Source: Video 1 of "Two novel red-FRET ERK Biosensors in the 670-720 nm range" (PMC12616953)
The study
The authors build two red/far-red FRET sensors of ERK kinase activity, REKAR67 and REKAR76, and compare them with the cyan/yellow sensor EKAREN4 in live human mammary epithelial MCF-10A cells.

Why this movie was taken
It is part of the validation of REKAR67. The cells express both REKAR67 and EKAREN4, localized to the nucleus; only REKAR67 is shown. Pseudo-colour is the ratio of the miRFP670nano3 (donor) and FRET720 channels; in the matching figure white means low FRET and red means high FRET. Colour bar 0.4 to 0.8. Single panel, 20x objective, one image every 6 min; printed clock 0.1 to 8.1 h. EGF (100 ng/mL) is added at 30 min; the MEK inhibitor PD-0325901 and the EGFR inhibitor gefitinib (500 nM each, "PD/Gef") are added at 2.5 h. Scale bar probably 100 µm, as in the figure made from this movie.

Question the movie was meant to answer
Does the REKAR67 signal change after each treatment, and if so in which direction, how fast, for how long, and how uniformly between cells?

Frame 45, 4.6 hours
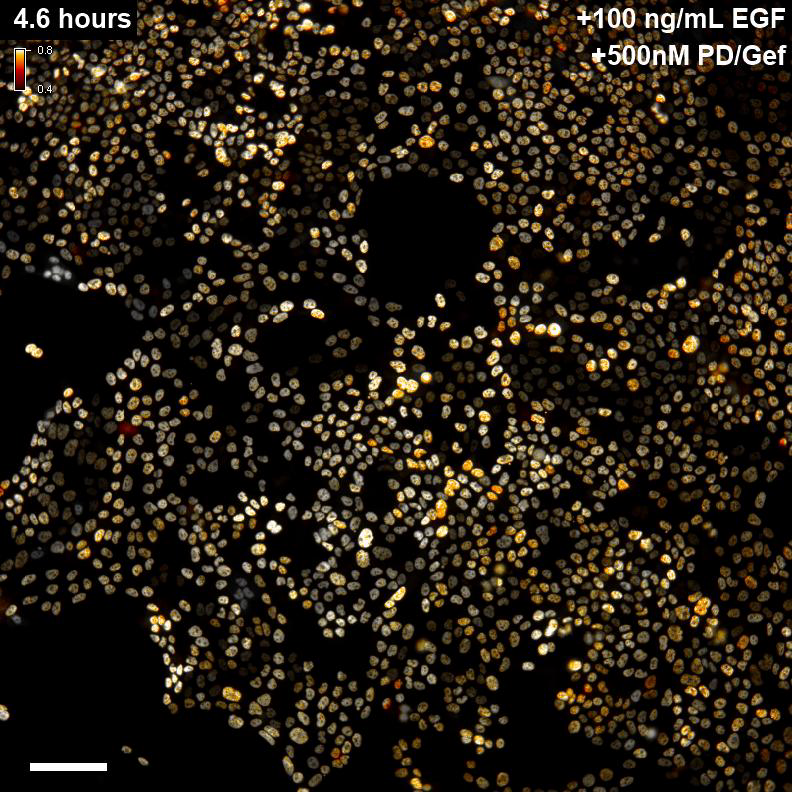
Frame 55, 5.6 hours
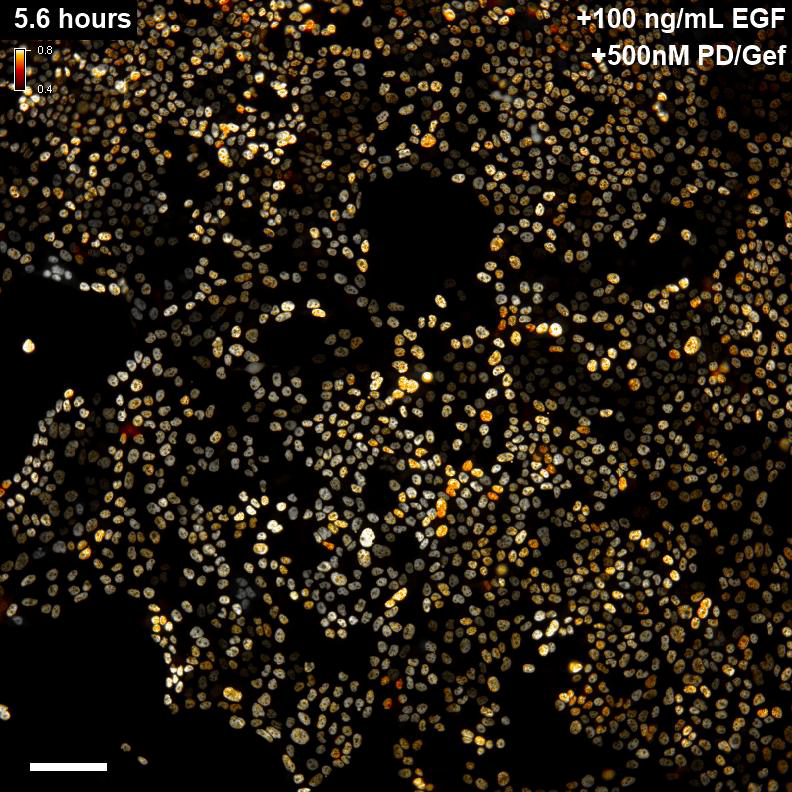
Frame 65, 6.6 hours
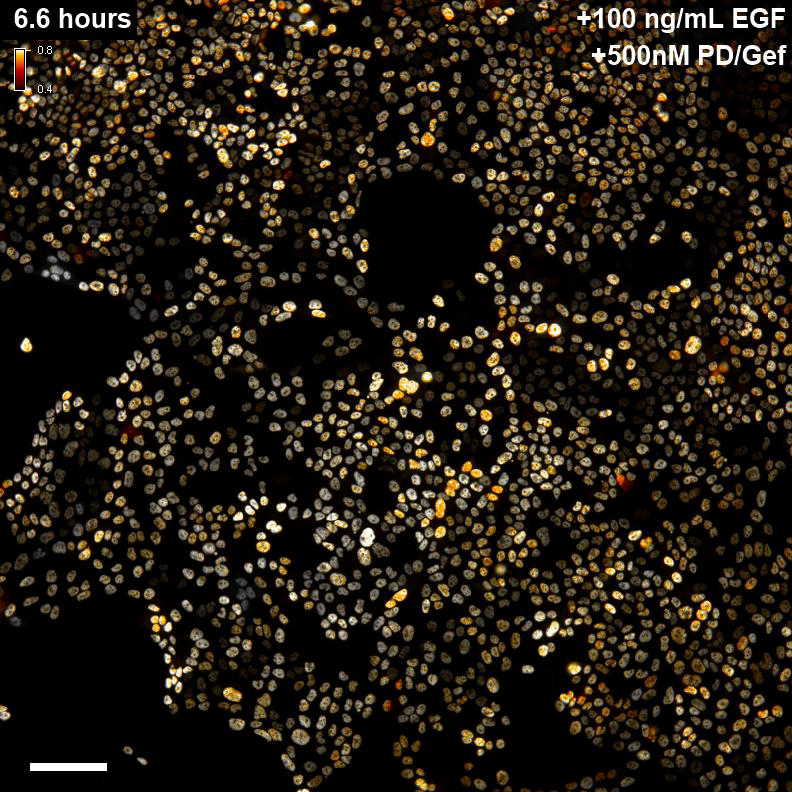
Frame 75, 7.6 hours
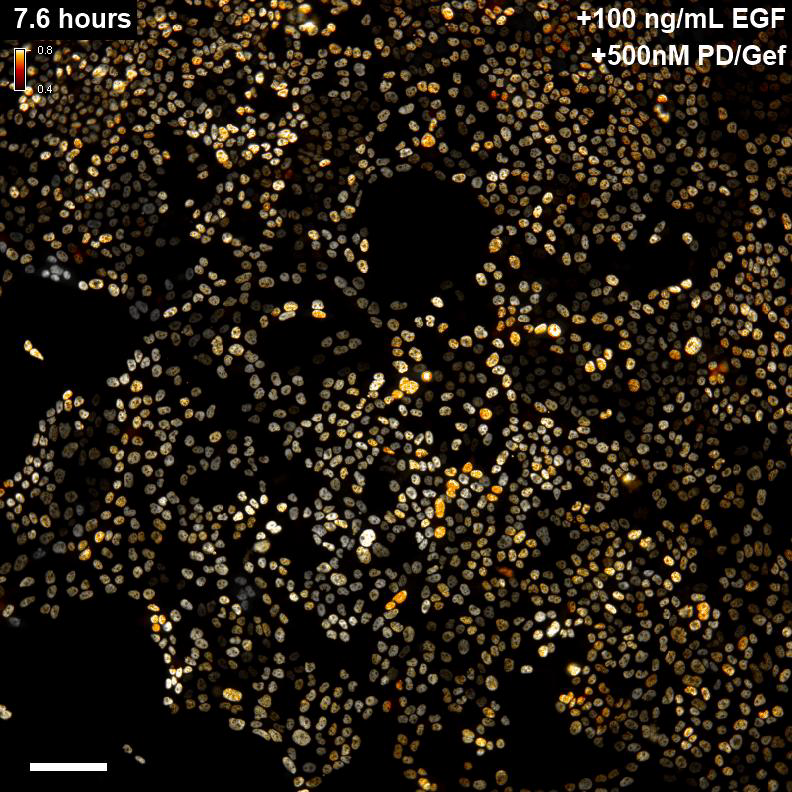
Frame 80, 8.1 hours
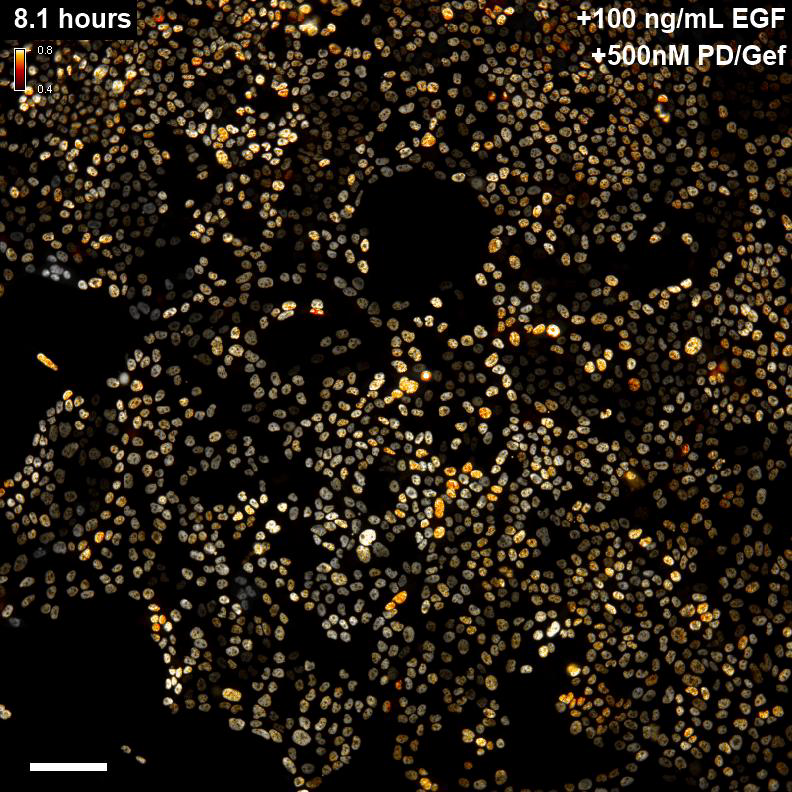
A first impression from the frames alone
Newborn nuclei pass through a roughly one-hour high-FRET phase while MEK and EGFR are blocked. Seen: pale, low-FRET mitotic bodies split, and the daughters then turn to high FRET and later return toward their neighbours' level. This repeats in several divisions while the rest of the sheet stays low. Per the earlier notes on companion movies, EKAREN4 rises in the same daughters and non-phosphorylatable REKAR67 stays low. Established: PD-0325901 with gefitinib should remove ERK phosphorylation, and Cdk1 can influence ERK sensors (PMC7615346). Inference: the rise comes after separation, not during mitosis, so simple Cdk1 carry-over fits poorly. Candidates are another proline-directed kinase, low phosphatase activity in early G1, import of sensor phosphorylated in the cytoplasm, or brief MEK-independent ERK activity. Either these ERK sensors misreport just after division, or daughters have a real ERK-like pulse.

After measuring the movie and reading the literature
Some newborn cells light ERK sensors despite blockers
In about four of ten cell divisions measured (21 of 54), daughter nuclei switch an ERK sensor on again about half an hour after dividing although EGFR and MEK are blocked; a red ERK sensor rises with it in the same cells, but not when its phosphorylation site is removed.

With EGFR and MEK blocked, ERK sensors in MCF-10A nuclei should stay quiet, and nearly all do. The first reader saw newborn daughters turn to high FRET. That is real, for a subset.

The two central divisions show it in REKAR67 and in EKAREN4 of the same cells. I collected divisions by mitotic shape and followed daughters against neighbours. EKAREN4 is high in mitosis, drops at anaphase, and in some pairs rises again, peaking 24-36 min later and mostly gone by 90 min. After removing duplicates, 12 of 26 and 14 of 28 events exceed the neighbour limit; 11 and 10 of these, 21 of 54 in all, truly rise a second time. The others may be the tail of mitosis, and more than half of divisions show no second rise. Sisters agree (r = 0.71 and 0.87).

The chief result against a general claim is REKAR76. In the same cells as EKAREN4 responders it did not rise (median -0.007, 14 traces). It is the weaker sensor, but a small rise was expected. The repeat across sensors is therefore EKAREN4 and REKAR67 only.

For REKAR67 the case is strong: 13 of 14 bright EKAREN4 responders rise, against 2 of 13 non-responders, r = 0.85, with the size that EGF gives for the same EKAREN4 change. With the phosphosite removed, 0 of 8 responders rise. Those are few, mostly moderate, and in another field. Responders are not unusually dim. Phosphorylation of the sensor site is thus the best reading, about 70%.

Seen: a second, phosphosite-dependent rise in some daughters. Untested: its cause. Cdk1 carry-over fails for events that fall before rising. A non-ERK proline-directed kinase, a phosphatase trough, ERK escaping the block, or import of phosphorylated sensor all remain, and no data here separate them. Divisions without drug were not measured, so a link to the drugs is also open.

The paper's figures, including S1, show no division-aligned trace; one EKAREN4 trace in S1H has an unexplained bump near 5.5 h over a flat mutant trace. Nearest known is mitotic erasure with variable reactivation in zebrafish daughters (PMC7615346), where signalling was not blocked. New here is a returning peak under EGFR and MEK inhibitors. Searches found no match, but cover open abstracts only. Deciding tests: ERK, CDK and JNK/p38 inhibitors at anaphase, and phospho-ERK staining of newborn pairs.

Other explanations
1. Cdk1 carry-over: EKAREN4 is high in mitosis (0.73 vs 0.95), and 8 mutant-field responders show no clear second rise, so it can explain those. It does not fit the 21 events that rise after falling. About 10% as the main cause; another mitotic-exit kinase is not excluded.
2. Dim, thin nuclei and background: responders are about as bright as neighbours (103 vs 121, 98 vs 110); dimmest-quartile neighbours read slightly lower (0.922 vs 0.960) with outliers. The mutant does not follow. 8%; may produce weak responses.
3. Import of cytoplasmic phosphorylated sensor into re-forming nuclei: fits timing, two sensors and the mutant. Against: the pools mix in mitosis and the whole body is low at anaphase. 10%.
4. Real ERK activity escaping blockade: the REKAR67/EKAREN4 scaling matches EGF; against, the rest of the sheet is suppressed. 25%.
5. JNK, p38, ERK5 or another proline-directed kinase, or a phosphatase trough: fits, untested. 45%. REKAR76's silence is a mark against 4 and 5 alike.
6. Debris or dying cells: seen as orange blurs, excluded because responders are recovering sister pairs.

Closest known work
Nearest, PMC7615346 (opened): Erk-KTR in zebrafish and Drosophila; Cdk1 off-target response, ERK 'mitotic erasure', then variable reactivation in daughters over 5-45 min with sister correlation. Same: low at division, variable rise in sisters. Left as new: a transient peak that returns, in human epithelial cells with EGFR and MEK blocked, in EKAREN4 and REKAR67, absent in the phosphosite mutant.
PMC12616953 (source, opened): no daughter result found.
PMC7614879 (opened by word search): Ras-ERK and mitotic exit; no ERK-sensor terms matched.
PMC12706509, PMC3926607: abstracts only. Searches 26-28, 31, 32, 35, 36, 38 gave no match; they cover open titles and abstracts only.

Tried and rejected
Segmentation timed out and was replaced (10, 11). A blur detector over the whole movie gave hundreds of false events, so only the drug period was used. No trend with time in drug (r = 0.00, 0.06), although responders cluster at frames 43-62; weak relation to nuclear brightness (r about 0.2). Starved frames 1-5: lowest-ratio nuclei were mostly single dim nuclei or debris, so the no-drug case is untested. Without a brightness filter the red measure is noisy: REKAR67 vs EKAREN4 r = 0.24, and the T/A null limit is -0.54. My first filing counted duplicate tracks and gave 8 REKAR76 responders; corrected here to 14 traces. In the third field daughters were paired automatically and events needed a high-FRET mitotic body, so its higher rate is less secure.

